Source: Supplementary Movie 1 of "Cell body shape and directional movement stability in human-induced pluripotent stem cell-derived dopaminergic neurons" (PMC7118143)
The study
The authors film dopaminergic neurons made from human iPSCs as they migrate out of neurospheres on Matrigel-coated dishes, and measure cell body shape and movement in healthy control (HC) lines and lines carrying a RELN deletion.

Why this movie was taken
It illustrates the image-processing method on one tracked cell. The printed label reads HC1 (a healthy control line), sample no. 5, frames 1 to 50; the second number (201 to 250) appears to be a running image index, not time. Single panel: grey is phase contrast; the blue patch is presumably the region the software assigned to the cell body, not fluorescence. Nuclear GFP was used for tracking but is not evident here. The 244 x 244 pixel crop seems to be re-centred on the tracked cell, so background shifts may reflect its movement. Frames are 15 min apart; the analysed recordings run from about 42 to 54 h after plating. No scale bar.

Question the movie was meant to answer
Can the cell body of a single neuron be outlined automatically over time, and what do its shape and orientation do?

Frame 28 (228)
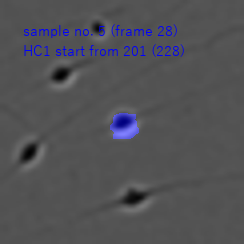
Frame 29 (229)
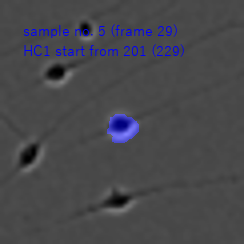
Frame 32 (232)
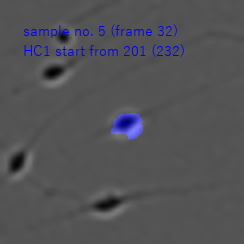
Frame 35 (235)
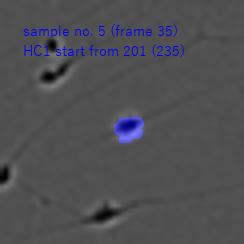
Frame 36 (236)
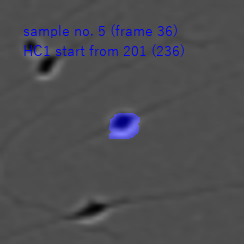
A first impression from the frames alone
Two successive two-lobed soma cycles resemble swelling-first migration. Seen: a compact soma becomes two lobes joined by a waist in frame 31, then one oval in frame 32. It develops a thickened process base and a front lobe again in frames 33-35, then is one oval in frame 36, leaving a thin trailing process. Known: in cortical interneurons an organelle-containing swelling enters the leading process before the nucleus (PMC7642122). Inference: these human dopaminergic neurons may use a similar cycle, here repeating about every hour, while the tracked cell shows no such stage at this sampling. A mixture of migration modes in one field would be notable.

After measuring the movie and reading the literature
A migrating human neuron inches forward in two strokes
One human neuron in this film twice held still, grew a bulge at its front and then moved its cell body forward to the bulge, which looks like the known two-stroke movement of migrating neurons, although what the bulge contains was never imaged and the claim that the neighbouring cell moves differently is not supported.

What this file cannot test comes first. It has no nuclear, centrosome or Golgi signal and one frame per 15 min, so the contents of each lobe, and the order of swelling and nucleus, are inferred. 

The visible event is real. Of 29 frames in which the following neuron was segmented, two (31, 35) show two lobes with a waist and one (34) a shoulder; in the other 26 it is a 15-20 px oval. Frames 31 and 35 separate into two parts at high threshold and stay the longest otherwise. 

Since the crop follows another cell, I used the dish as reference. Debris and masked background agreed within 2.3 px in 9 of 9 testable pairs. In 2 of 2 episodes the rear lobe stayed put while the front lobe formed 13-14 px ahead, and the soma next appeared at or beyond it. It overshot the front-lobe peak by about 4 and 8 px, so 'moves into the bulge' is approximate. Total darkness also varied, from 7.4k in frame 30 to 10.2k in frame 31, and cannot serve as conserved mass. 

In the second episode the rear keeps its full width while the bulge grows, favouring swelling first. In frame 31 the lobes are more alike and a squeezed nucleus is a serious rival. 

Two inferences are dropped. One interval does not make an hourly cycle, and the same cell moved fastest in frames 22-26 without a visible bulge. Nor is there evidence of two modes: the tracked cell also rests and jumps, 0-17 px per frame, once 16 px while compact. Published swellings last about 11 min in mouse interneurons, shorter than the frame interval. 

A second neuron probably shows one more example in frames 1-2, but debris touches it. The one other movie gave no clear case; three of its frames passed the shape filter but looked elongated, and its steps could not be measured. 

The source text and all six figures do not report it; the supplementary figures were unavailable. The nearest paper opened, PMC7642122, describes the same sequence in mouse interneurons, and a review treats it as standard for cortical neurons. Human iPSC interneurons show nuclear saltations, and mouse dopaminergic neurons show spurts and rests. What remains is one cell, two episodes, in a human dopaminergic culture: an ordinary extension of a known behaviour.

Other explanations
1. Squeezed (hourglass) nucleus caught mid-passage: about 35% for f31, 20% for f35. For: similar lobes in f31 (58:42 darkness); nuclear elongation is part of the same published cycle. Against: rear lobe had not advanced; full-width rear in f34-35. The deciding test, nuclear GFP, cannot be run on this file. 
2. Front lobe is another cell or passing fragment: about 5%. For: darkness rises 38% from f30 to f31. Against: no body arrives or leaves, f29 was already 9.6k, and two episodes end with one soma. 
3. Text, halo or focus artefact: about 3%. The cell is clear of text in f31-35 and the shape holds across thresholds. 
4. Recentring of the crop: excluded for these steps by debris and background. 
5. Two real migration modes: about 10%. The only support is that bulges are unseen in the tracked cell; aliasing explains that equally well.

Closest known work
Nearest: PMC7642122 (opened at passages), mouse MGE interneurons: a cycle starts with a cytoplasmic swelling in the leading process and ends with the cell body moving into it; 2.50 events/h, swelling 11.27 min, translocation 14.87 um. Same sequence; differs in species, cell type, labels and rate. 
PMC5532600 (opened): review of dilation/swelling, nuclear elongation and repeated saltation in cortical neurons. 
PMC2440755 (opened at passages): cortical neurons; dilation at the process base precedes nuclear movement. 
PMC6349407 (opened at passages): mouse dopaminergic neurons in slices with rests and fast bipolar spurts; no match for swelling, dilation or nucleokinesis. Nearest by cell type. 
PMC13179061 (opened at passages): nuclear saltations in human iPSC cortical interneurons. 
PMC6052151 (opened at passages): same group, trajectories only in the passages seen. 
PMC7490296 (abstract only): two-step saltatory movement as a general feature. 
What is left as new: the same visible sequence in a human iPSC-derived dopaminergic culture, 1 cell, 2 episodes; not found in a limited search.

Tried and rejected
Two-peak detector: also flags shallow splits in main f12, 20, 29, 46, 47 and several Movie 2 frames, so it is not specific alone. 
Long-and-indented filter (major axis >24 px, solidity <=0.86): main f1, 12, 31, 34, 35, 40, 46 of 163 cell-frames and Movie 2 f9, 12, 16 of 102. By eye f12 is soma plus debris, and f40 and f46 are an elongated soma with a spike. 
Main f1 rear neuron: registration puts its front lobe at (37,185) and the f2 soma is at (41,186), so it moved to the front lobe; debris keeps this only probable. 
The tracked cell is not always compact: 26-32 px in f1-3 and f7, without two lobes; it also shows backward steps of 6-8 px (f17, 24, 38), real or registration error. 
Repeated frames: none within f28-36 (f30-31, 31-32 and 35-36 differ clearly). Movie 2 f49 and f50 are nearly identical (mean difference 1.03), and the main movie's f49-50 step of 0 is suspect too; neither matters here. My first statement that no repeats were flagged was too broad. 
No micrometre scale is claimed.

